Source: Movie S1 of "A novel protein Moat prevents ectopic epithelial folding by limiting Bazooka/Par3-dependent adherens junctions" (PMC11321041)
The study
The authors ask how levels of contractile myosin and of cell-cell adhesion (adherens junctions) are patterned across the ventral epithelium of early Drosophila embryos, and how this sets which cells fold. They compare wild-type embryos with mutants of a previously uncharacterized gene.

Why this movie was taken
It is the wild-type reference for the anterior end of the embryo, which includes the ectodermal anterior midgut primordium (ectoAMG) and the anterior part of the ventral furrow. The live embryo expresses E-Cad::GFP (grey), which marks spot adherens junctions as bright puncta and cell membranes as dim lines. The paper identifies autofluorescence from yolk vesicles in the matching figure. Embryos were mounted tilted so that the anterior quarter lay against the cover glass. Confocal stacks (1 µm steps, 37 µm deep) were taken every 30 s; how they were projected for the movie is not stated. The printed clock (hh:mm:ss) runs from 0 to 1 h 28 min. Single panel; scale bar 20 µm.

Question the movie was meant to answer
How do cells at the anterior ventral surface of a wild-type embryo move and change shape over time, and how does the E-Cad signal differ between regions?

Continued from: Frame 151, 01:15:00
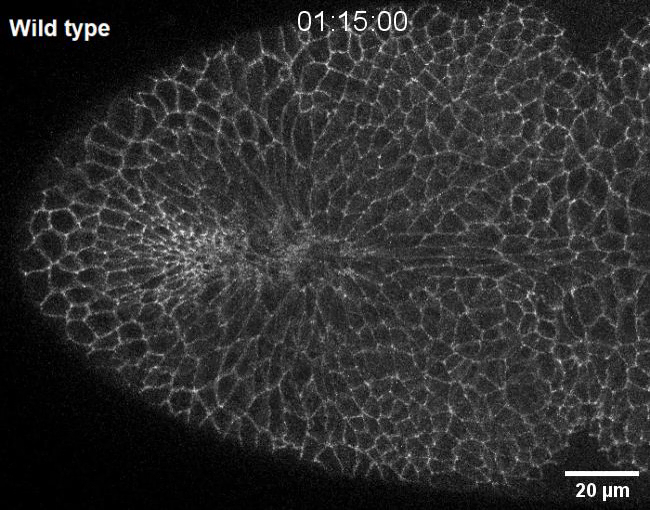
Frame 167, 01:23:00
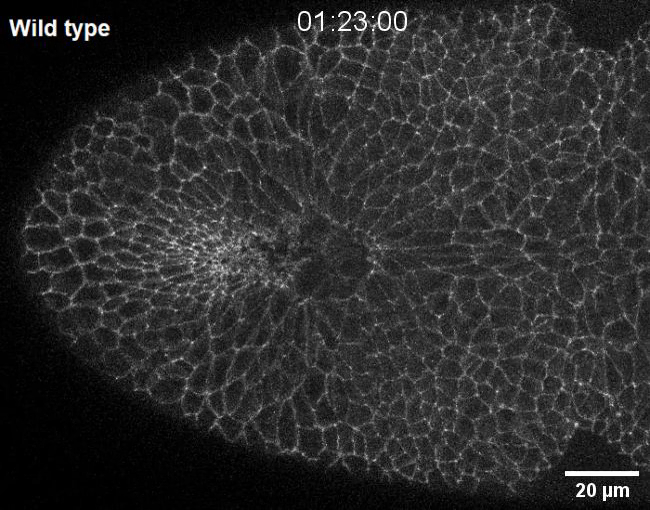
The ectoAMG and stomodeum now behave differently, though both ride trunkward with the surrounding sheet. The stomodeal E-Cad cluster moves about 7 µm and the ectoAMG's rear edge 6–7 µm, as does midline ectoderm further back, so the distance between them hardly changes. Contraction along the midline has therefore nearly paused, although narrow polar cells still taper into the stomodeal fan. A small, ragged dark hollow at the fan's trunkward side persists and becomes clearer, so invagination remains likely there, though its depth is not resolved.

From about 1:19, smooth, rounded dark profiles appear in the ectoAMG and enlarge into a group roughly 20 µm across. The dark patch seen there earlier may therefore have been a cell rounding for mitosis. In other fly epithelia, mitotic entry can disperse apical myosin and reverse constriction; the ectoAMG could do so here, but no cytokinesis is visible and a widening pit could look similar. E-Cad is now much weaker in the ectoAMG than in the stomodeum.

Surrounding spokes persist, so tension remains. At one anterior margin, small, crisp cells replace broader ones, probably after division. One lateral cleft changes little, while the other widens slightly again.

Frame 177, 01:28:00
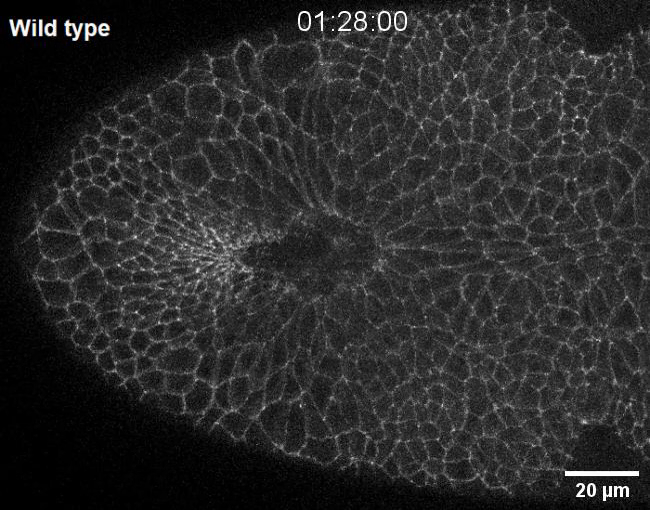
The ectoAMG now shows its clearest invagination, as the ragged hollow beside the stomodeum and the dark ectoAMG area behind it merge into one midline cavity roughly 30 µm long and up to 20 µm wide. The fine E-Cad mesh that separated them is lost progressively, most plainly in the last two minutes. This leaves a sharp, V-shaped headward lip formed by the stomodeum, where narrow E-Cad-rich cells converge in bright files and disappear. The lip itself recedes about 12 µm headward while the cells bordering it move 2–3 µm trunkward, so the opening eats into the stomodeal fan as cells pass over its rim, probably carrying constricted apices below the imaged depth. The rear edge shifts only about 2 µm, so the opening grows from the head side.

The rounded ectoAMG profiles lose their distinct outlines without visible cytokinesis, and the rear of the cavity stays slightly brighter with faint lines than its deep middle. Rounded cells may have sunk with the pit, divided unseen, or been its floor; the mitotic reading stays unproven.

Flank spokes persist, showing continued pull. Beside the polar fan, clusters of small, crisp cells replace broader, dim ones, while other cells enlarge and round along one margin, so division continues around the fold.

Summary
The embryo's epithelium is a sheet whose cells are joined by E-Cad junctions, so pulling in one region stretches its neighbours. From 0 to about 15 min, ventral mesoderm internalizes in a wave moving headward at about 6 µm per minute, slowing to half that after 11:30. Flanking cells stretch into spokes around its tip while the lips behind seal. The advance ends in a transverse cleft by about 21 min. Flank cells near the cephalic furrow round up by 9:30 and divide by 15:30; divisions then spread through the head, and the spokes are largely gone by 36 min. From about 37 to 58 min, the head–trunk boundary spreads apart at the midline, head cells moving headward and trunk cells trunkward, probably as the cephalic furrow unfolds there. Lateral head cells meanwhile regain bright junctions and meet in a midline seam by 53 min. Two primordia then draw in head tissue: the dim presumptive ectoAMG, ringed by spokes by 58 min, and the E-Cad-rich stomodeum, which advances on it from the pole. A shared cavity is clear by 1:28. The lateral clefts shrink from about 58 min to 1:15, after which one partly reopens.

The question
The movie answers partly. Movement and shape are clear: cells beside the furrow lengthen toward it, most lateral cells move inward with little deformation, and anterior cells stay broad (0:00–11:30). The presumptive ectoAMG shows no pit during furrowing but invaginates much later (1:15–1:28). A companion movie continues the same embryo with the authors' labels: the bright, V-lipped fan is the stomodeum and the dim area behind it is the ectoAMG. E-Cad puncta are initially strong laterally and sparse or faint anteriorly. Late on, E-Cad is strongest in the stomodeum and falls well below it in the ectoAMG, which sinks or rounds as it dims. Absolute junction levels remain uncertain because depth, curvature, crowding, division and unspecified projection affect brightness. Fate is not marked early, and myosin is not labelled.

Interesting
1. Ventral furrow and ectoAMG fold in two separate episodes in wild type. In the companion movie of a *moat* mutant, the furrow instead runs on far toward the pole as one long fold, so *moat* may keep the ectoAMG from folding with the mesoderm. I am confident of the contrast between these two embryos, less so of its mechanism. Myosin imaging in both genotypes, with ectoAMG fate markers, could test it.

2. The late contraction is lopsided, then pauses. From 1:02 to 1:15 stomodeal cells move about 18 µm trunkward and the ectoAMG's rear edge only about 2 µm; from 1:15 to 1:23 both slide about 7 µm with the whole ventral sheet, and the gap between them hardly closes. The pause coincides with dark, rounded profiles in the ectoAMG, so mitosis might interrupt its contraction. The movements are measured, the cause is a guess. Histone and myosin imaging, and *string* mutants that block these divisions, could test it.

3. E-Cad looks dim in many large rounded cells and brighter in their smaller successors (36–47 min), although one rounded cell stayed bright. In the fly wing epithelium, E-Cad is known to fall as cells round for mitosis and to return afterward (PMC7132200); these head cells may do the same. I am moderately sure of the dimming. E-Cad and histone imaging at constant apical depth could test it.

